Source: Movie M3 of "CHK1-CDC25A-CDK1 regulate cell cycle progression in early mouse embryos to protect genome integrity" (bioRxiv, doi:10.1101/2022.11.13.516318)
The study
The authors remove the checkpoint kinase CHK1 from mouse oocytes, fertilise with wild-type sperm, and follow cell cycle timing and chromosomes in the embryos. They also study CDC25A, a phosphatase that activates the mitotic kinase CDK1.

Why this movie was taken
To follow tagged CDC25A while CDK1 is partially inhibited to slow entry into mitosis. Zygotes were injected with Cdc25a-Egfp and H2b-mCherry cRNAs, then treated with 2.5 µM RO3306 (CDK1 inhibitor). Three rows, one embryo each: WT (Chk1 WT, top), and two embryos lacking maternal Chk1, labelled mKO1 (middle) and mKO2 (bottom). Columns: CDC25A-EGFP (cyan), H2B-mCHERRY (magenta, chromosomes), transmitted light (grey). Light-sheet imaging, 3 µm optical sections, every 10 min. The printed clock runs from 28:30 to 68:00 h, presumably after hCG injection, the paper's time reference. Scale bar probably 20 µm, as in the matching still figure.

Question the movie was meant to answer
With CDK1 partially inhibited, how does the CDC25A-EGFP signal behave over time in embryos with and without maternal CHK1, and how does it relate to their nuclear and division events?

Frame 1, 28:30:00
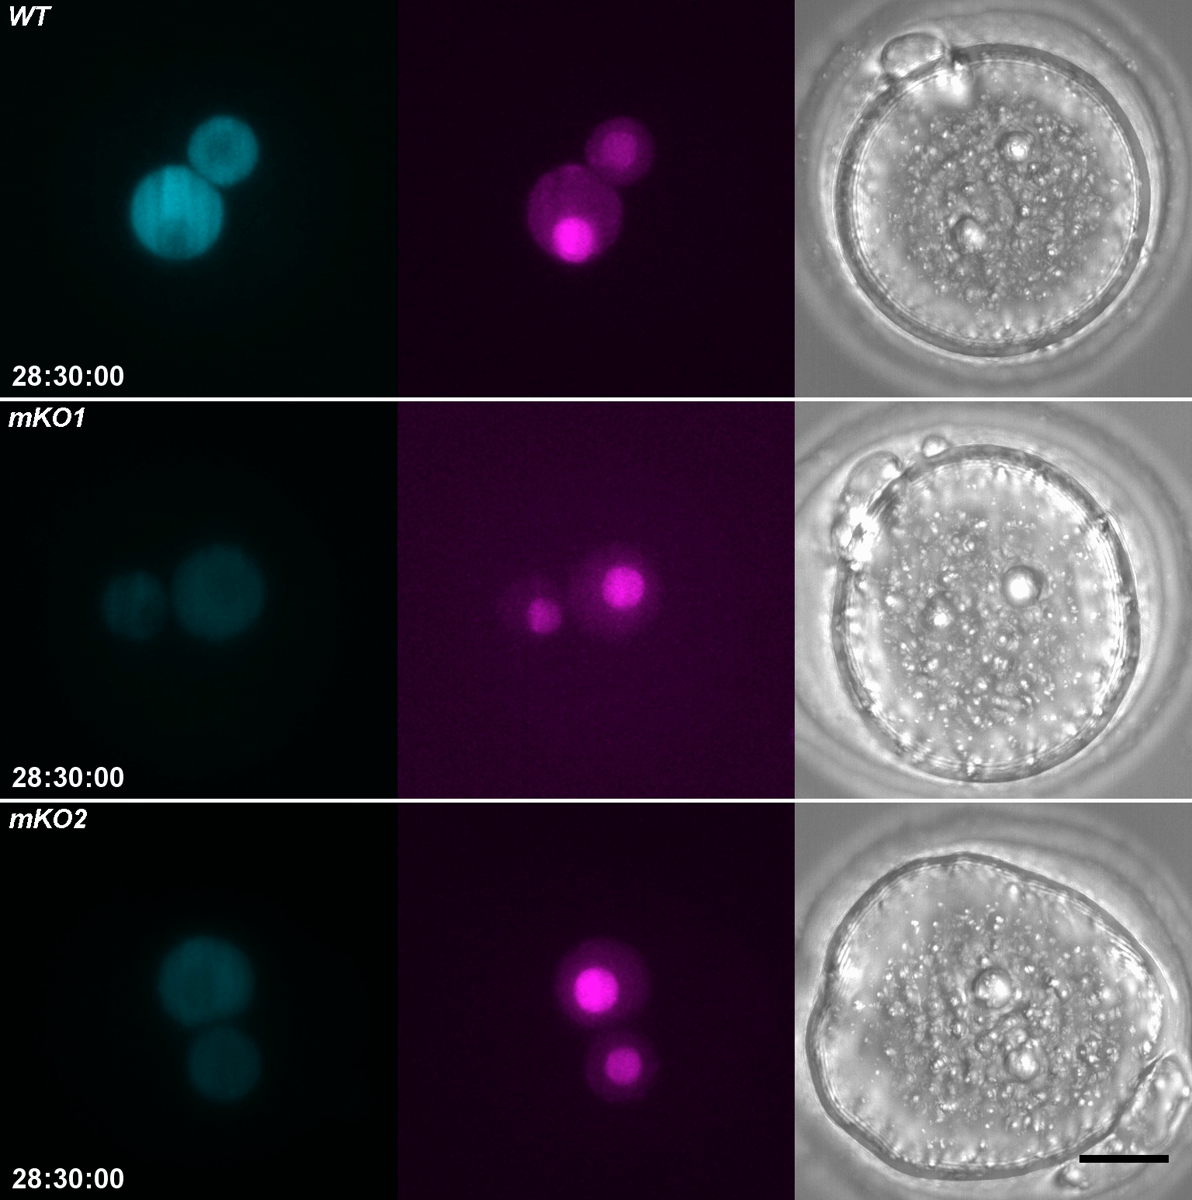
Each row is a one-cell mouse embryo: a large cytoplasm with polar body material beside it and two separate pronuclei, one from each parent. The genomes stay apart through S phase and G2, then condense and meet on the first mitotic spindle. Entry into that mitosis depends on CDK1, which WEE1/MYT1 hold inactive by phosphorylation and CDC25 phosphatases activate. In other cells, CHK1 restrains CDC25A, largely by marking it for degradation. RO3306 now weakens CDK1 itself, stretching the approach to mitosis so that CDC25A can be watched with and without maternal CHK1.

All three zygotes are in interphase. CDC25A-EGFP fills both intact pronuclei and is nearly absent from the cytoplasm, so it is being imported or retained there, away from any cytoplasmic CDK1. H2B-mCHERRY shows no condensed chromosomes; it fills the nucleoplasm faintly and concentrates in one ball per pronucleus, matching the round body in transmitted light, probably the nucleolus precursor body with surplus tagged histone. The larger pronucleus is probably paternal.

CDC25A-EGFP is brighter in the WT than in either mKO, the opposite of what simple loss of CHK1-driven degradation predicts. Injected cRNA dose or pronuclear stage could differ, so each embryo's change over time will be more informative than this starting level.

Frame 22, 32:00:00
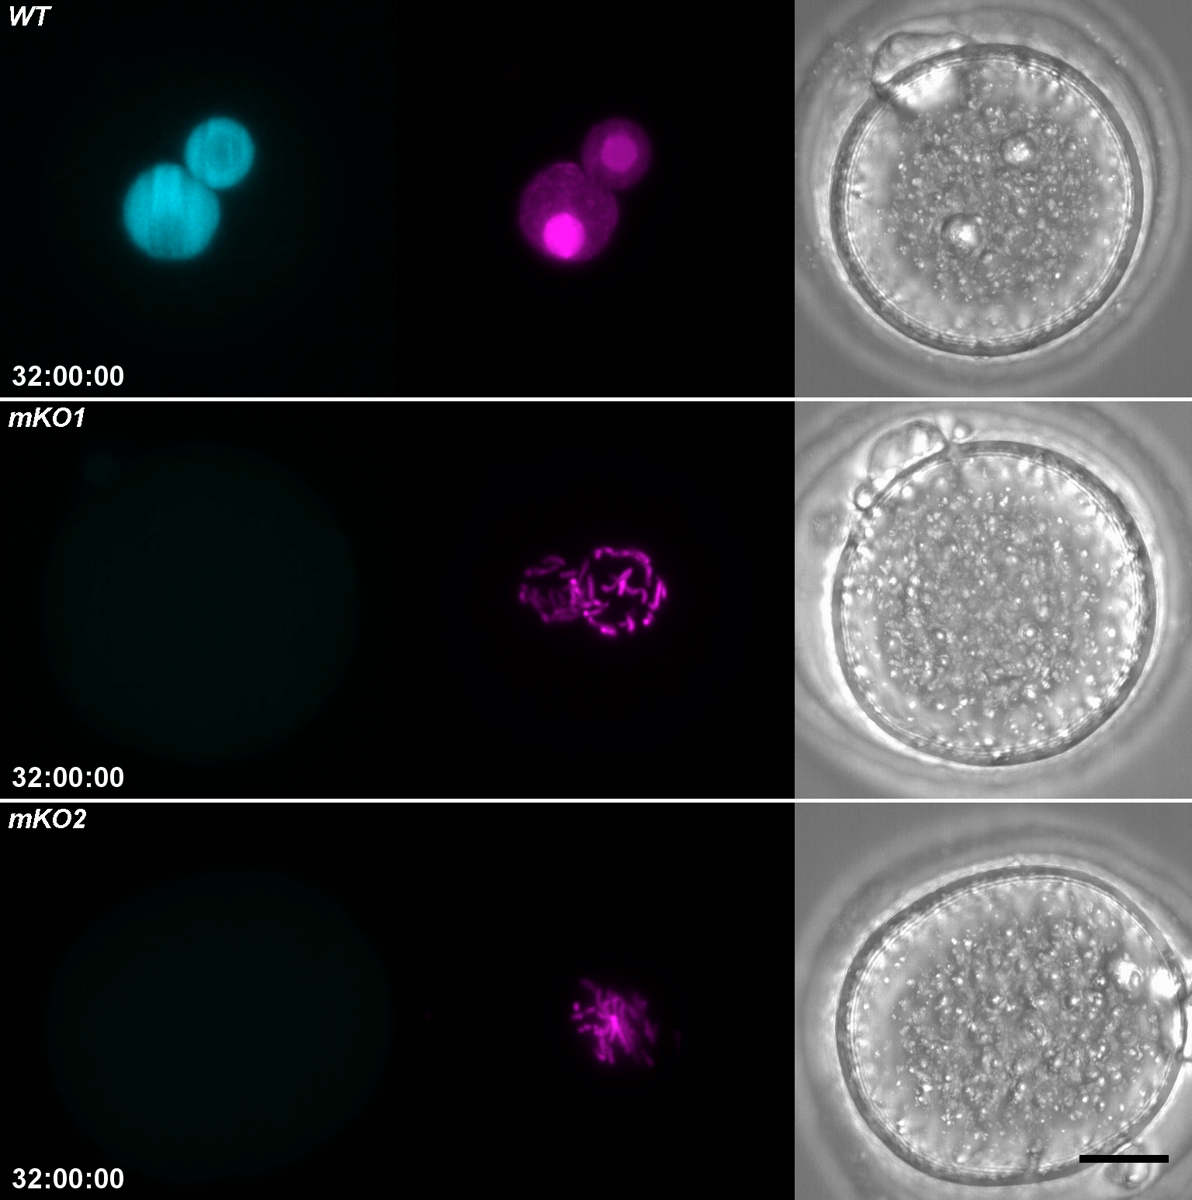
Both embryos lacking maternal CHK1 have entered mitosis despite CDK1 inhibition, while the WT is still in interphase. mKO2 goes first, between 31:00 and 31:30; its two parental chromosome groups, still separate at 31:40, have merged by 31:50, probably gathered by the forming spindle. mKO1 follows: H2B turns patchy inside intact pronuclei at 31:30, then by 32:00 condensed chromosomes outline two shells where the pronuclei were, and the nucleolus precursor bodies have dispersed.

CDC25A-EGFP first rose in the pronuclei of all three embryos, then left those of the mKOs in a graded way. In mKO2 it falls to about 40% of its peak between 31:00 and 31:20, and in mKO1 to about 30% between 31:20 and 31:50, while the pronuclear outlines persist, the cytoplasmic haze rises and H2B turns patchy. Only then does it become even, at 31:30 and 32:00. Net export, or a leaking envelope, therefore precedes full envelope breakdown and runs alongside early condensation. The pronuclei hold only about 4% of the cell volume, so dilution could explain most of the dimming; degradation is not shown.

The WT has the most pronuclear CDC25A yet has not entered, so total amount alone does not set the timing. CHK1 may limit CDC25A's activity or its access to cytoplasmic CDK1, though three embryos cannot settle this.

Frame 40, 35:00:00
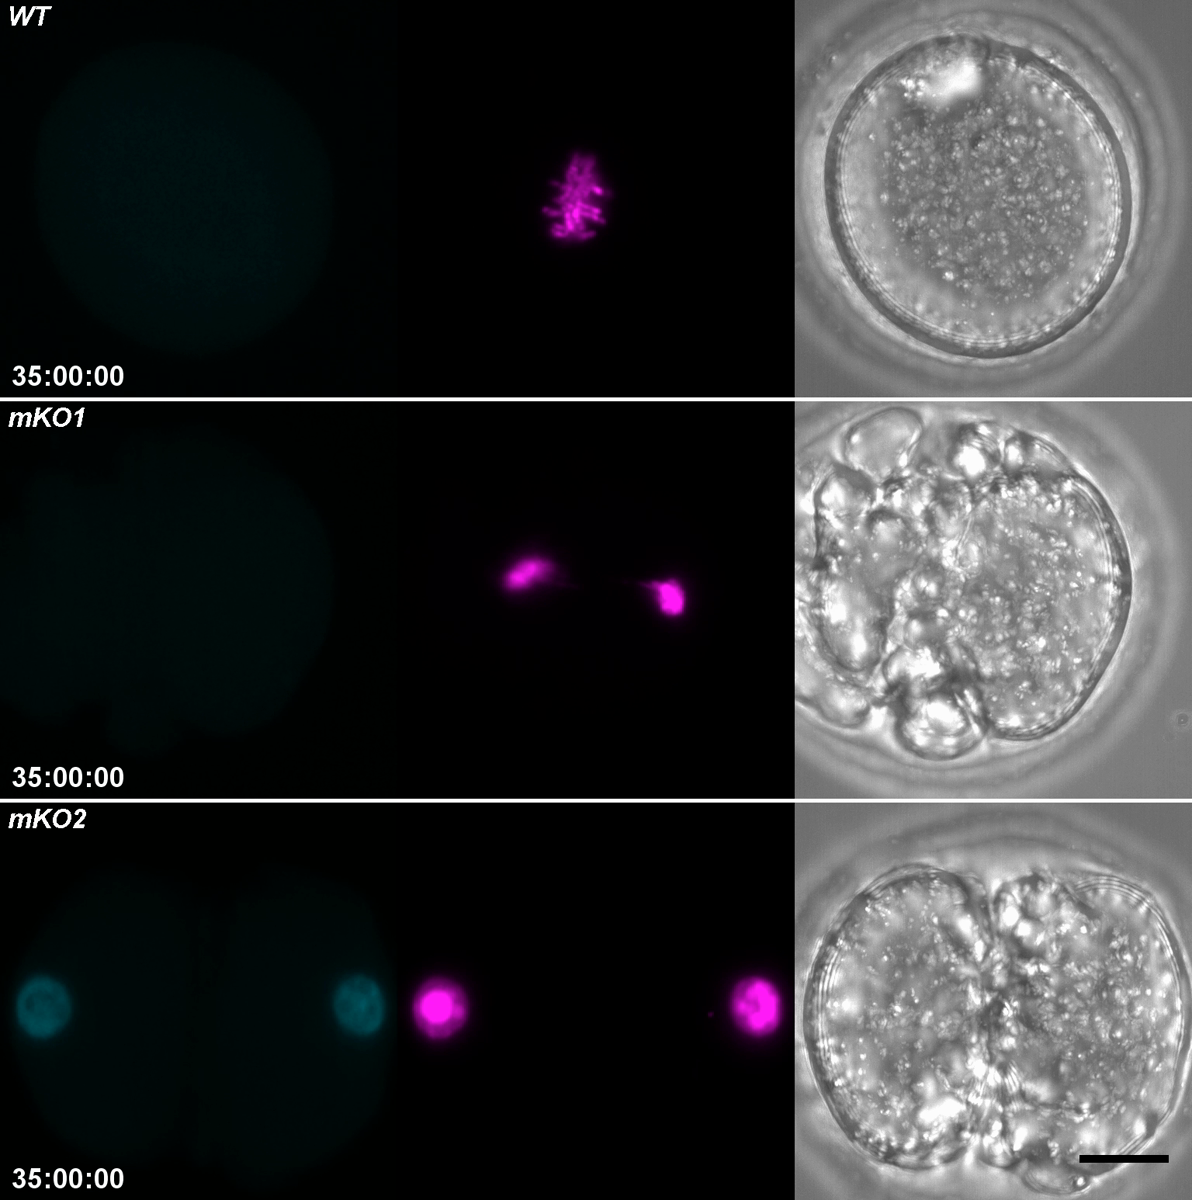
The WT zygote has now entered mitosis too, 1-1.5 h after the mKO embryos, and repeats their order of events. Its pronuclear CDC25A starts to slip at about 32:20, is down to about 40% at 32:50 while the outlines still hold and H2B turns patchy and then thread-like, and is even through the cell by 33:00 with condensed chromosomes. They then gather on a plate and have not separated by 35:00, probably because the spindle checkpoint is still holding off anaphase. Graded release of CDC25A as condensation begins is therefore not specific to CHK1 loss.

Both mKO embryos kept condensed chromosomes for nearly 3 h, then separated them. mKO2 did so by 34:10, with a furrow already present, and CDC25A begins to reconcentrate in its daughter nuclei at 34:40. That needs working nuclear import, of either surviving or newly translated protein. mKO1 is in anaphase by 34:50. At 35:00 CDC25A has not returned to its compact chromosomes, so its nuclei have probably not reformed. Faint H2B tails point inward, possibly stretched chromatin, while its cortex bulges and blebs around the furrow.

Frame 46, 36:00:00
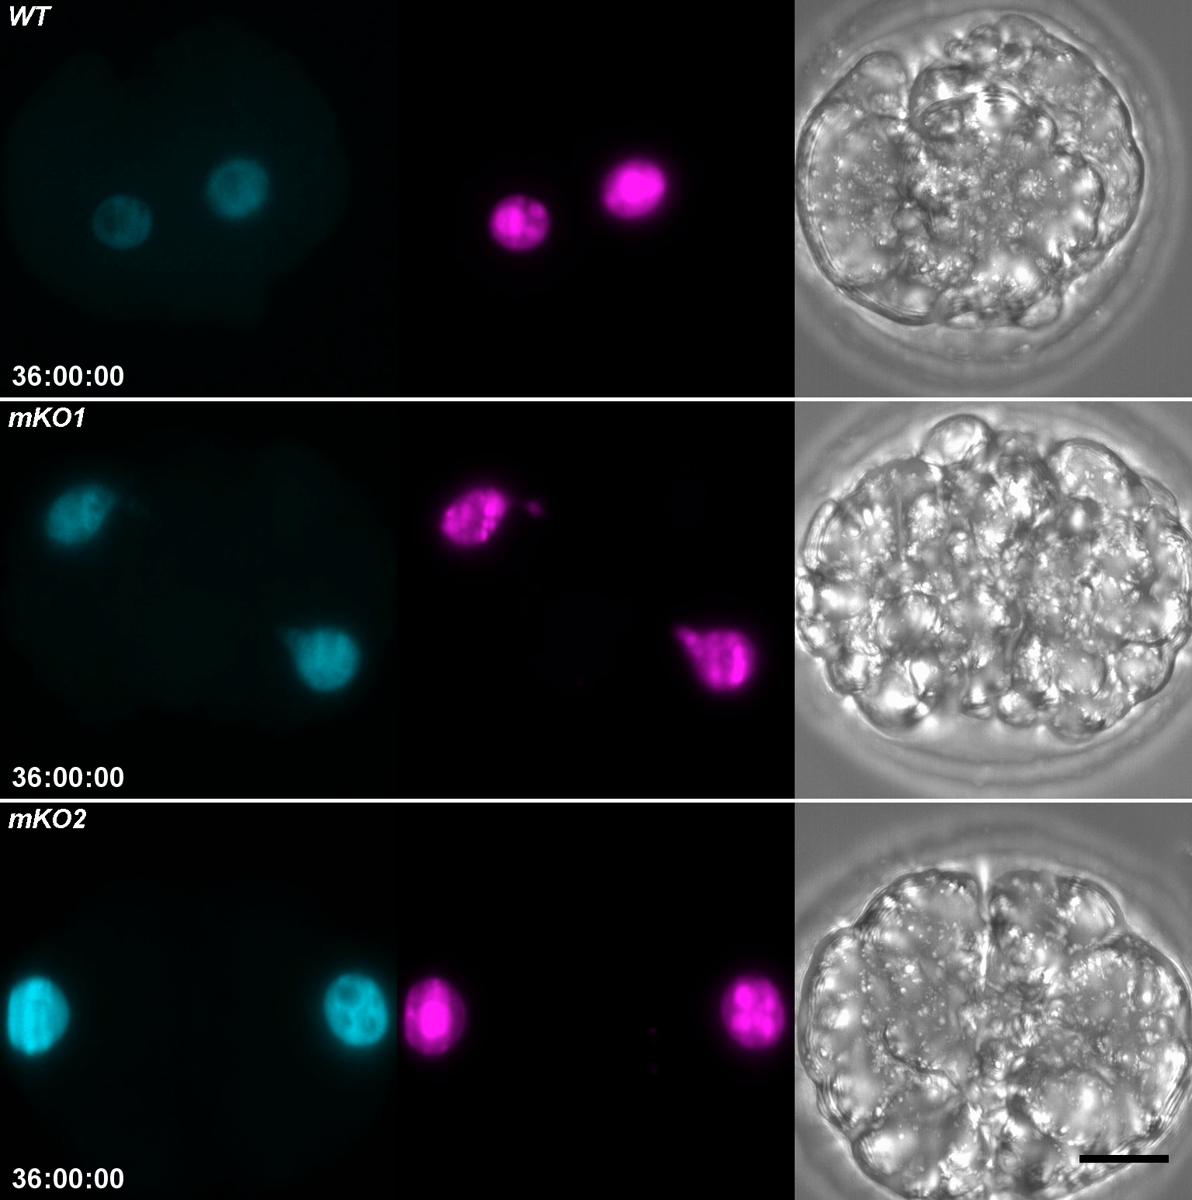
The WT zygote has satisfied its spindle checkpoint and exited mitosis: after about 2 h of condensed chromosomes, it separates them cleanly between 35:10 and 35:20, with a furrow already cutting in. Its chromatin then swells into two rounded nuclei, and CDC25A reappears in them from about 35:50, so nuclear import has resumed.

mKO1's inward H2B tails lengthen and point toward each other, which supports a chromatin bridge drawn out as the daughters parted. One tail ends as a small separate-looking piece, perhaps a micronucleus. CDC25A returns from 35:20 and also fills the other nucleus's beak, so the new envelope probably encloses it. Segregating damaged or incompletely replicated DNA could cause this, but mKO2 shows no such bridge.

CDC25A is brightest in mKO2, then mKO1, then WT, which is also the order of nuclear reformation, so nuclear age may explain the ranking without genotype. The WT cortex now bulges too, so blebbing is not specific to CHK1 loss.

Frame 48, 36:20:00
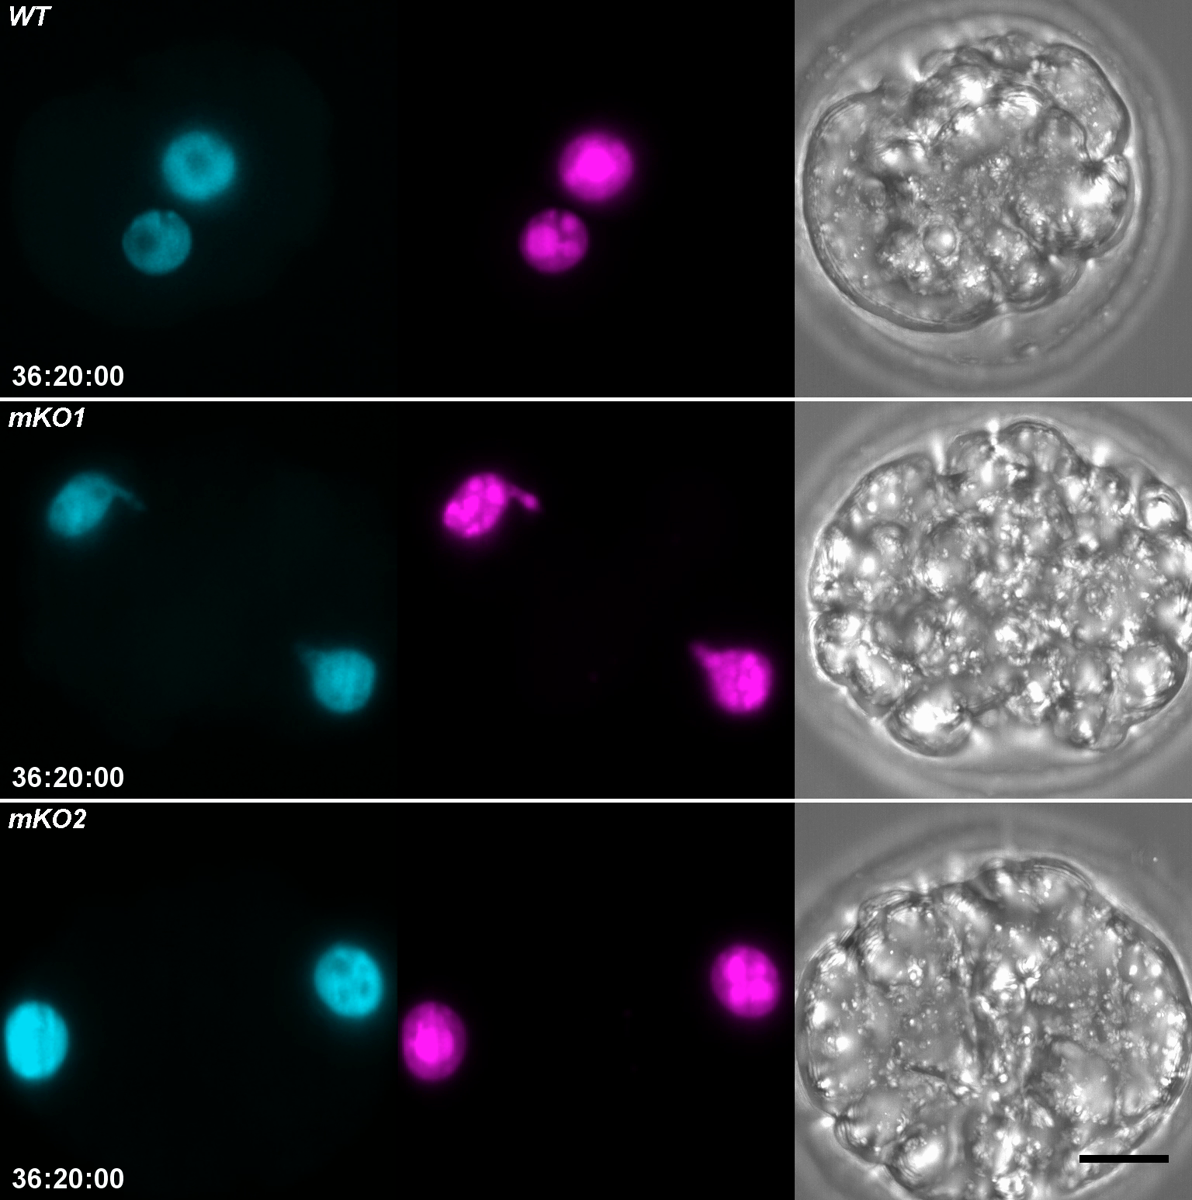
The WT daughter nuclei are now refilling quickly: over 20 minutes they swell and their CDC25A-EGFP about doubles, reaching mKO1's level, while mKO1 brightens by about a quarter. Import of pre-existing protein and new translation from the injected cRNA could both contribute. Because the WT nuclei are younger than mKO1's yet have caught up, nuclear age alone no longer explains the earlier ranking; cRNA dose or tag stability could also matter.

CDC25A leaves round gaps where H2B is concentrated, clearest in WT and mKO2, so nucleolus precursor bodies are probably reassembling and excluding CDC25A while taking up surplus tagged histone.

In mKO1, an H2B-positive thread joins the small piece to its nucleus and also contains CDC25A. That makes it an enclosed nuclear extension rather than the separate micronucleus I suggested.

The WT nuclei now lie closer together and the furrow is hard to follow. The embryo may have turned in its zona, or the furrow may be regressing; this view cannot decide.

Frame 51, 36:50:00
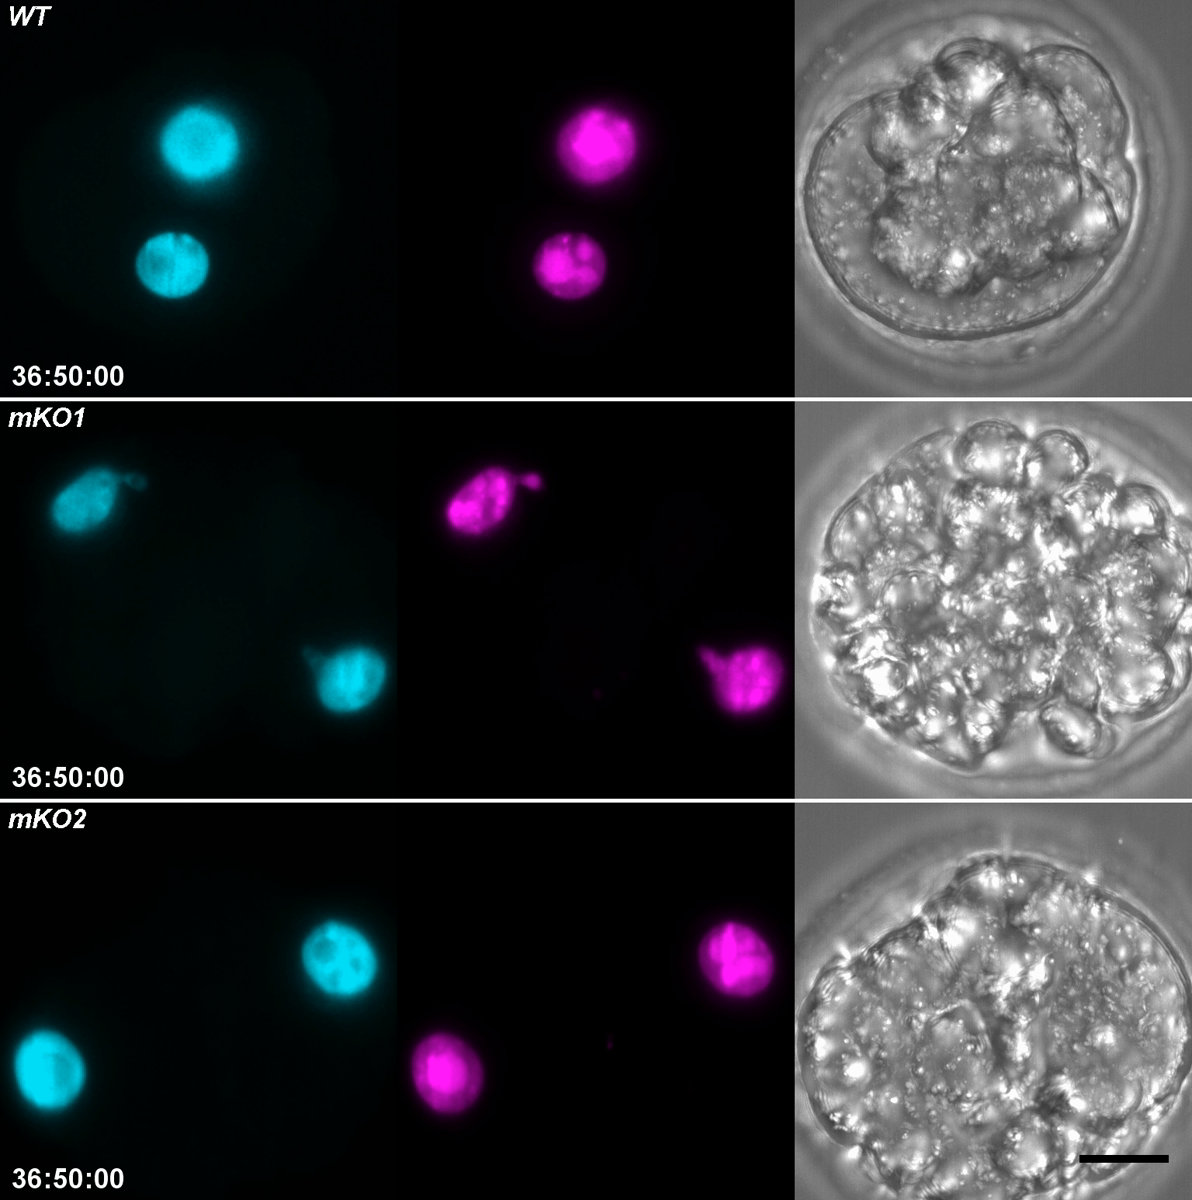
The WT daughter nuclei are still concentrating CDC25A. Both brighten at each time point, overtaking mKO1 and approaching mKO2, whose signal is near the display ceiling. The WT cytoplasmic haze looks slightly fainter as the nuclei fill, which favours import of the dispersed pool, though new translation probably contributes. In other cells, APC/C-Cdh1 destroys CDC25A after mitosis; here supply evidently exceeds any such loss. With CHK1 present, WT nuclei can still accumulate it strongly, so nuclear level alone does not mark the genotype.

In mKO1 the sisters begin to diverge: both gain CDC25A to 36:40, but by 36:50 the nucleus with the beaded extension has slipped back while its partner holds, leaving net gains of about a sixth and a quarter. A leaky envelope around the stretched chromatin could explain this, but so could depth in the embryo. The bead stays attached and still holds CDC25A.

The WT nuclei have moved apart, from about 20 to 28 µm, weakening the furrow-regression idea. Its surface blebs have partly smoothed, but a complete boundary between daughters is still not clear.

